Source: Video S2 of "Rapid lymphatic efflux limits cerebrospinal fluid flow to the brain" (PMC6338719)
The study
The authors infuse fluorescent or MRI tracers into the cerebrospinal fluid (CSF) of mice and follow where they go, comparing outflow from the skull with distribution at and in the brain, in awake, anaesthetised and dead animals.

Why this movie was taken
To follow tracer in a living mouse under ketamine/medetomidine anaesthesia without opening the skull. The near-infrared tracer P40D800 (2.5 µL, 200 µM; bright in this greyscale image) was infused into the right lateral ventricle. The single view is the opposite (left) half of the brain, seen through the intact skull with a fluorescence stereomicroscope at 20x magnification. The authors measured signal over the lateral ventricle on the imaged side and over the quadrigeminal cistern, a CSF space; neither is labelled in the frames. The exact mouse strain is not stated for this movie. One frame every 15 s; the printed clock gives time after the end of infusion, from 19 min to 60 min 45 s. Scale bar 1000 µm.

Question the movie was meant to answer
How does the distribution of CSF-infused tracer, as seen through the skull, change over time in a living anaesthetised mouse?

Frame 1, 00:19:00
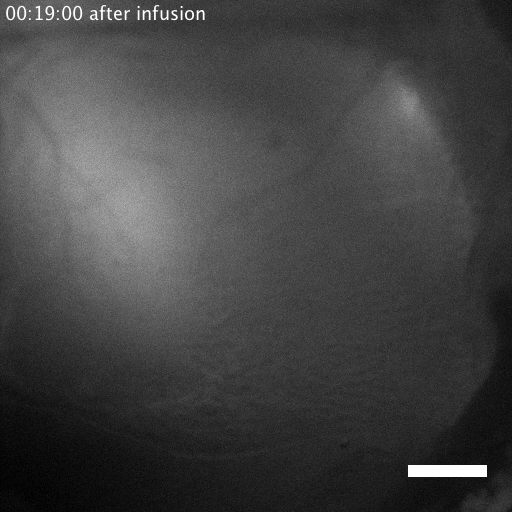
The system is the CSF circulation of a living, anaesthetised mouse. Choroid plexus secretes CSF into the ventricles. It normally passes from the lateral ventricles through the third ventricle and aqueduct to the fourth ventricle, then out into the subarachnoid cisterns. Earlier mouse work shows much of it leaves the skull along perineural routes to lymphatics, while some tracer follows pial vessels along the brain surface (PMC5681558). P40D800, a dye-labelled PEG of about 40 kDa (PMC11388277), should cross vessel walls poorly and so report CSF movement. The experiment asks where it goes over the next 42 minutes: staying in the ventricles, moving into cisterns, spreading over the cortex or leaving.

At 19 minutes, tracer has already reached the hemisphere opposite the infusion. The broad, soft-edged glow probably marks the left lateral ventricle, blurred by scattering in overlying brain and bone; tracer likely crossed through the interventricular foramina. Dark lines crossing this glow are probably superficial blood vessels shadowing it. A smaller, sharper focus about 4 mm away fits the quadrigeminal cistern near the midline, implying that some tracer has already left the ventricles. A faint branched line on the lateral cortex suggests that tracer is also just reaching surface vessels there. Direction of flow cannot be read from one frame.

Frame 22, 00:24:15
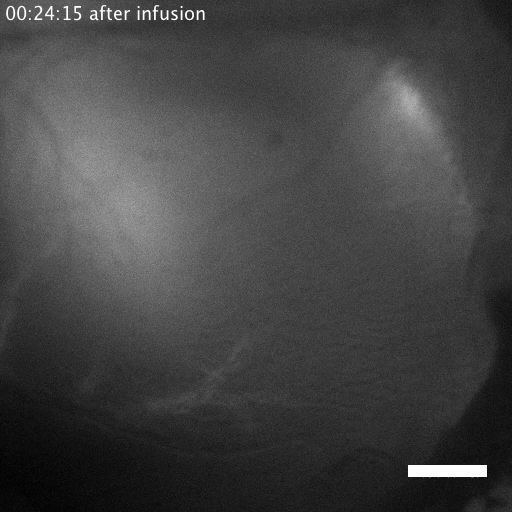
Tracer is now shifting from the ventricle to the outside of the brain. The glow over the lateral ventricle fades by about 8% while the quadrigeminal cistern brightens steadily, by nearly a fifth, its signal lengthening along the posterior edge of the hemisphere. Because the two change in opposite directions, a global illumination drift cannot explain both, although bleaching could add to the ventricular loss. The likely cause is continued CSF secretion and pulsation washing tracer through the aqueduct and fourth ventricle into the cisterns.

A second pathway is strengthening on the lateral and anterior cortex. The branched lateral line becomes distinct, clearest from about 22:30, and its position fits branches of the middle cerebral artery. A long line at the anterior edge of the view brightens at least as early, and the foot of a short branch between the two appears. Tracer has probably come up from the basal cisterns in the CSF space around these vessels; in mice given a sister tracer, arteries at the brain base and middle cerebral branches were labelled by 10 minutes when examined after death (PMC5681558). The frames cannot separate perivascular space from wider subarachnoid space, or show entry into brain tissue.

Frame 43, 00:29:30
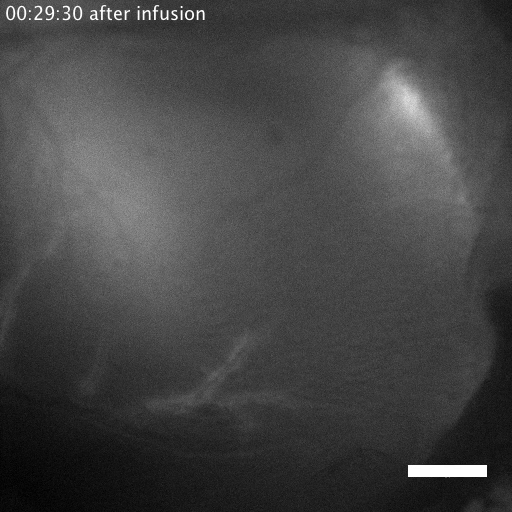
The ventricles keep handing tracer over to the CSF spaces outside the brain. Signal over the lateral ventricle falls by another 7% or so, while the quadrigeminal cistern brightens gradually, without an abrupt pulse, and is now clearly the strongest signal. Its glow extends further along the posterior edge of the hemisphere, as expected if tracer is arriving faster than it is cleared and spreading through the connected subarachnoid space.

The surface pathway is filling and lengthening too. The presumed middle cerebral artery tree is sharper, with a posteriorly directed branch now distinct, and its main dorsal branch can be followed a few hundred micrometres further toward the midline. The short anterior branch and the longer anterior line also strengthen, the latter reaching further dorsally into the edge of the ventricular glow. This dorsal advance, though modest, fits supply from the basal cisterns; fading of the glow behind the lines helps reveal the anterior ones. Diffuse haze over the lateral posterior cortex rises, which could be light scattered from the cistern or a thin layer of subarachnoid tracer. No sharp front crosses the cortex between branches, although weak or deep signal could be missed through bone.

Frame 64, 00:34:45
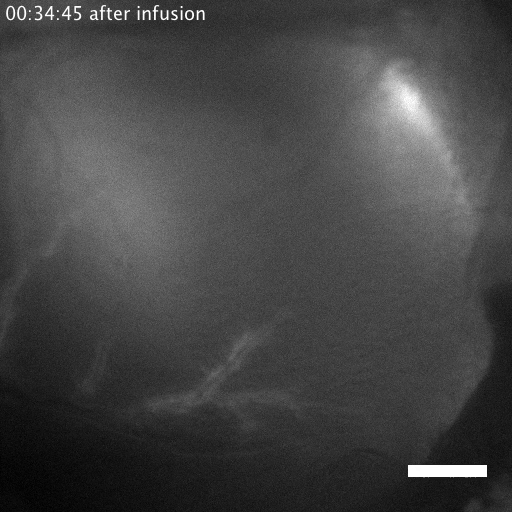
The lateral ventricle keeps losing tracer, by nearly a tenth over this interval, while the quadrigeminal cistern and its lateral extension along the back of the hemisphere still gain it gradually. Arrival in the cistern therefore still exceeds clearance, and ventricular washout by CSF flow remains the likeliest supply.

The newer development is outward lengthening of the surface pathways. The presumed middle cerebral artery's lower trunk changes little, but its main dorsal branch brightens and can be followed roughly 0.4 mm beyond its earlier visible end, toward the midline. The anterior line now runs further across the ventricular glow, where a dark trace lay before. A vessel that first shadows deeper tracer and then gains tracer alongside it would do this; a skull suture is less likely. Gain at the far ends while the trunk stays steady supports spread from the basal cisterns along the vessels more than a uniform rise, although the fading glow also helps reveal the anterior line. Parts of the main branch look double-edged, as expected if tracer flanks a dark vessel lumen, but the skull blurs this detail. Haze over the posterior cortex keeps rising with the cistern, without a sharp front between branches.

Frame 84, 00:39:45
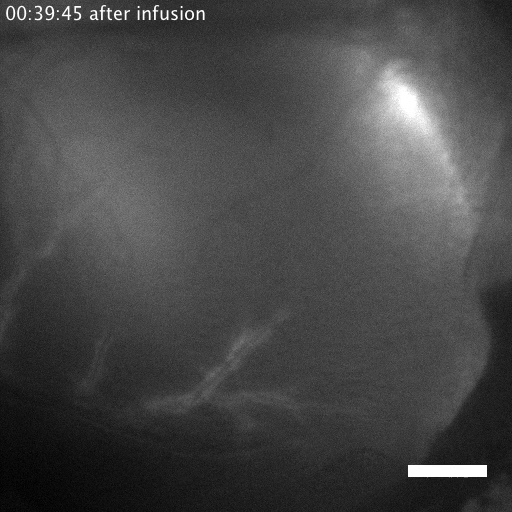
The two CSF compartments are still moving in opposite directions, and the surface arterial pathway is filling unevenly. The quadrigeminal cistern keeps gaining tracer, gradually until the last frames, and its extension along the back of the hemisphere brightens too. The brightest core looks near saturation, so its later gain may be underestimated. The broader haze over the adjoining posterior cortex also strengthens; this could be scatter from the cistern, or tracer in CSF beneath the overhanging cortex. The lateral ventricle fades by another 7% or so, consistent with continued washout.

Along the presumed middle cerebral artery, the lower trunk is at a plateau, so supply there probably balances onward spread and loss. Beyond it, the distal part of the main dorsal branch still brightens strongly, with little further reach, and the short anterior branch strengthens and is easier to follow dorsally. Tracer is thus probably still moving outward past a trunk that has stopped gaining. Paired edges along the main branch persist. The cortex between the anterior and main branches gains nothing, as the ventricular glow behind it fades, and no tracer front advances across it.

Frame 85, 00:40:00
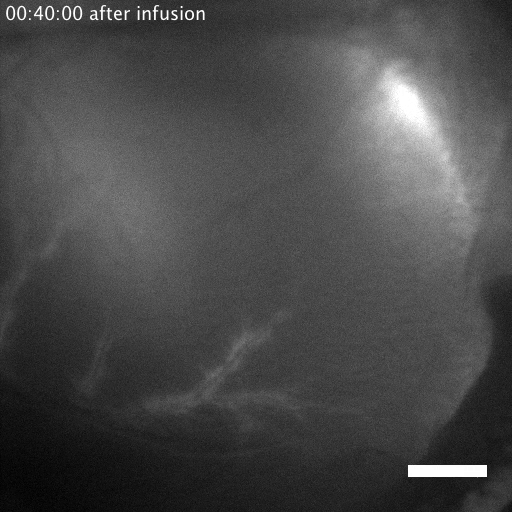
A pulse of tracer-laden CSF may have entered the quadrigeminal cistern, although a small tilt of the head could mimic it. Within 15 seconds the signal in and around the cistern, including the region just behind the hemisphere, rises by roughly 6–8%, much faster than the slow filling seen so far. The ventricle and anterior cortex rise by only about 1.5–3%, some of which could be scattered cistern light, so a general change in illumination does not explain the step.

The brain had already shifted by about 20 µm in the frame before, when the cistern's rise had also begun to quicken. A movement or deep breath could therefore have displaced CSF toward the cistern; equally, the movement could have altered how much of this deep space is seen. No breath or pressure is recorded, so one frame cannot decide.

The ventricle shows no drop to match the cistern's gain. The presumed middle cerebral artery branches keep their reach and their paired edges, with only a slight brightening, so the event centres on the cistern rather than the arterial pathway.

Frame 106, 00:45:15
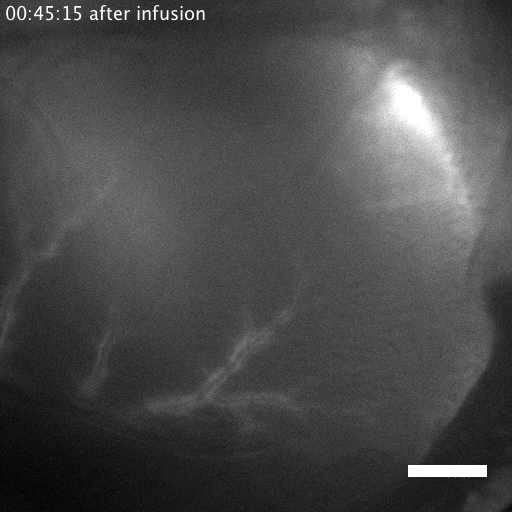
Tracer is still spreading along surface vessels, and their filling accelerates. The presumed middle cerebral artery's trunk brightens again, by about a quarter, and its main dorsal branch can be followed about half a millimetre further toward the midline, its faint tip emerging gradually. The short anterior branch gains by about half and reaches further dorsally. The anterior line brightens along most of its course, including the part crossing the ventricular glow, but its tip advances only slightly. Part of these gains appears at 41:30, when the brain returns abruptly to its earlier position, so restored alignment or focus probably helped; the rest is gradual. Paired edges are clear along the main and short branches, again fitting tracer beside a darker lumen.

The quadrigeminal cistern loses about a third of its 40:00 step in the next frame but keeps the rest and fills further, so that step was not just a passing blur, though saturation hides the core's true rise. A faint line strengthens across the adjoining posterior cortex, perhaps another vessel or a tissue edge. Farther anteriorly, one of the dark lines over the fading ventricular glow begins to show brighter edges. The ventricle fades by another few per cent, consistent with continued washout, and no front crosses the cortex between vessels.

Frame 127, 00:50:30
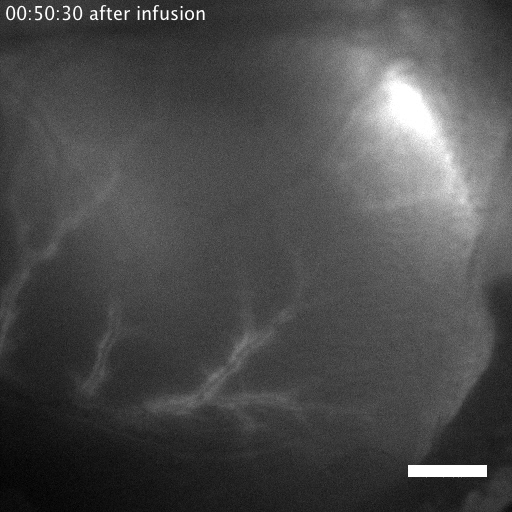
Tracer is filling the surface vascular tree strongly, including finer side branches, more than it lengthens the main routes. The presumed middle cerebral artery's main dorsal branch ends about where it did, but its trunk brightens by about a third and its distal segment and a dorsal side twig stand out better. The short anterior branch brightens by a similar fraction or more and can be followed slightly further dorsally. The anterior line gains a side twig and a faint continuation toward the midline. Continued supply from the basal cisterns into connected periarterial or subarachnoid space is likely; alignment and sharpness stay steady, so imaging changes explain little of the gain.

Anterior to that line, a dark line seen since the start is now flanked by two brighter edges. Its oblique course matches the dorsal rostral cerebral vein labelled in the study's Video S3, where tracer also lies on both sides of a dark lumen, so tracer is probably collecting beside veins too.

The lateral ventricle fades further, fitting washout, while the quadrigeminal cistern rises more slowly outside its saturated core. A branched oblique line joins the line across the posterior cortex, beside another dark vessel, which favours vessels over a tissue edge. Cortex between branches shows no advancing front.

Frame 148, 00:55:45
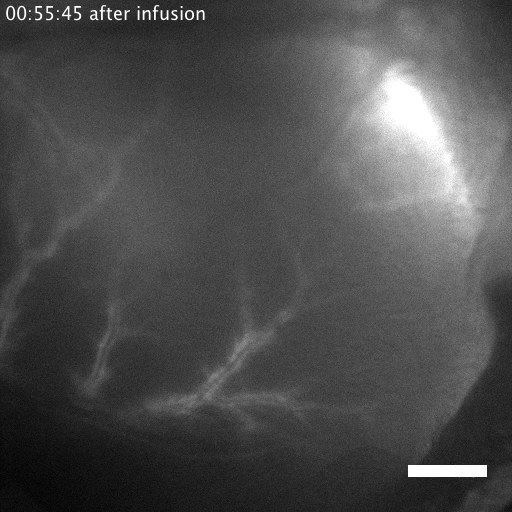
Tracer is still reaching further into the surface vascular network, most clearly at the front of the hemisphere. The anterior line's dorsal continuation, faint at 50:30, strengthens and can be followed for roughly a millimetre toward the midline. The oblique dark line anterior to it, probably the dorsal rostral cerebral vein, gains clearer bright edges on both sides, and a fainter line links it to the anterior artery-like line. Tracer around the vein could come from the neighbouring arterial pathway or from subarachnoid CSF near the midline; the frames do not show which. Linked pial arteries could also form part of this layout.

Finer branches keep filling: a curved side twig of the short anterior branch extends posteriorly, and the main branch's dorsal twig strengthens, while the trunk's gain slows. The lateral part of the anterior line begins to dim slightly as its dorsal part brightens, as expected if the strongest tracer has moved on, although it lies at the edge of the view.

The quadrigeminal cistern's near-saturated core widens slightly while the ventricle fades. Haze beside the core now gains at about half its rate ten minutes earlier, so arrival is coming closer to balancing clearance. Cortex between vessels shows no advancing front.

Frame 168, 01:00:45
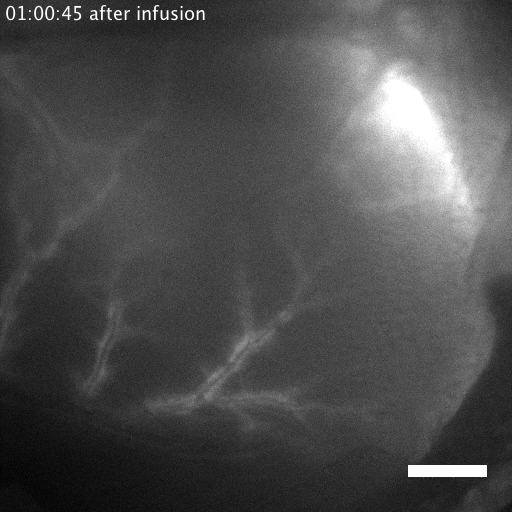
The CSF system is settling toward balance: the ventricle is nearly cleared of visible tracer and filling outside the brain has almost stopped gaining. The lateral ventricle's glow now barely stands above the neighbouring cortex. The quadrigeminal cistern's core widens slightly, but its unsaturated extension gains slowly and the haze beside it is nearly flat, so arrival and local clearance are probably close to equal there, though saturation hides the core.

The presumed middle cerebral artery's lower trunk dims slightly and the lateral part of the anterior line dims more, while the main branch's distal segments hold or gain. Its distal end now seems to fork, with very faint twigs dorsally and posteriorly, and the short branch gains a faint dorsal continuation. Slow onward spread as supply from below wanes would give this pattern; a small focus change could contribute. The presumed vein keeps its paired edges.

Over the whole movie, tracer shifts from ventricle to cisterns and along surface vessels, probably veins as well as arteries, without a visible front crossing the cortex between them. The spreading dotted pattern around penetrating vessels seen after death or perfusion in the study's other movies does not develop here. This view cannot exclude weak or deep tissue entry, nor measure outflow from the skull.

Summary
In a living mouse, CSF made by the choroid plexus normally passes through the ventricles into cisterns and the subarachnoid space. P40D800 shows where this fluid carries tracer. At 19:00 the tracer had already crossed to the uninfused hemisphere. The presumed lateral ventricle glowed broadly, a small focus marked the presumed quadrigeminal cistern, and a faint line lay on the lateral cortex. The ventricle's excess over nearby cortex then halved roughly every 15–20 minutes and was about four-fifths gone by 60:45. The cistern brightened and spread along the back of the hemisphere, its core near saturation from about 40:00, and its unsaturated parts slowed toward a plateau in the last ten minutes. Continued washout by CSF flow is the likely cause.

From about 22:30, tracer strengthened along lateral and anterior vessels, probably middle cerebral artery branches and another artery supplied from the basal cisterns. Filling moved outward: the lateral trunk paused between about 30 and 40 minutes while distal parts kept brightening, all branches gained again after 41:30, and finer twigs and a presumed vein followed by 50:30–55:45. By 60:45 the most lateral segments were dimming slightly. A cistern step at 40:00 followed a small brain movement and may have been a CSF pulse or a change of view.

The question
The movie answers this partly. The redistribution itself is clear: signal moves from the ventricle to the quadrigeminal cistern and, separately, into branched routes along surface vessels. Comparing 19:00, 29:30 and 40:00 shows the reversal between ventricle and cistern; 29:30, 50:30 and 60:45 show the branches filling. No broad front crosses the cortex between vessels. Diffuse haze does rise by about half over the lateral posterior cortex; scatter from the cistern or thin subarachnoid tracer could cause it. The study's dying animal (Video S4) and perfused animal (Video S7) show many spreading dots around penetrating vessels within minutes. No such pattern develops here, which suggests that tracer stays mostly at the surface in this living mouse.

Several things remain open. Early spread before 19 minutes is missing, bleaching could add to ventricular loss, and saturation hides late cistern gain. Scattering through bone prevents separating perivascular from subarachnoid tracer or excluding weak or deep tissue entry. One animal cannot show variability, and this view does not measure outflow from the skull.

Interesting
First, tracer runs as paired edges along the main and short anterior branches, clearest at 50:30 and 60:45. This suggests CSF channels flanking a darker lumen. I am moderately confident; the labelled arteries in Video S3 show the same pattern. Two-photon imaging with a blood-plasma dye would test it.

Second, the anterior oblique route is a dark line against the ventricular glow at 19:00 but has two bright edges by 50:30–60:45. Its course matches the dorsal rostral cerebral vein labelled in Video S3, so tracer probably lies beside a vein, filling later than the arteries. Confidence is moderate; the fading glow also helps reveal the edges. Artery and vein labelling would confirm it.

Third, filling arrives later with distance along the main branch: over about 1.5 mm, first visibility is delayed by some 18 minutes and half-filling by about 8, an apparent 1–3 µm/s. Typical particle speed around mouse pial arteries was about 19 µm/s (PMC6242982), so the front may reflect dilution, mixing and detection threshold more than fluid velocity. Confidence is low. Tracking microspheres alongside tracers of different sizes would separate flow from diffusion.

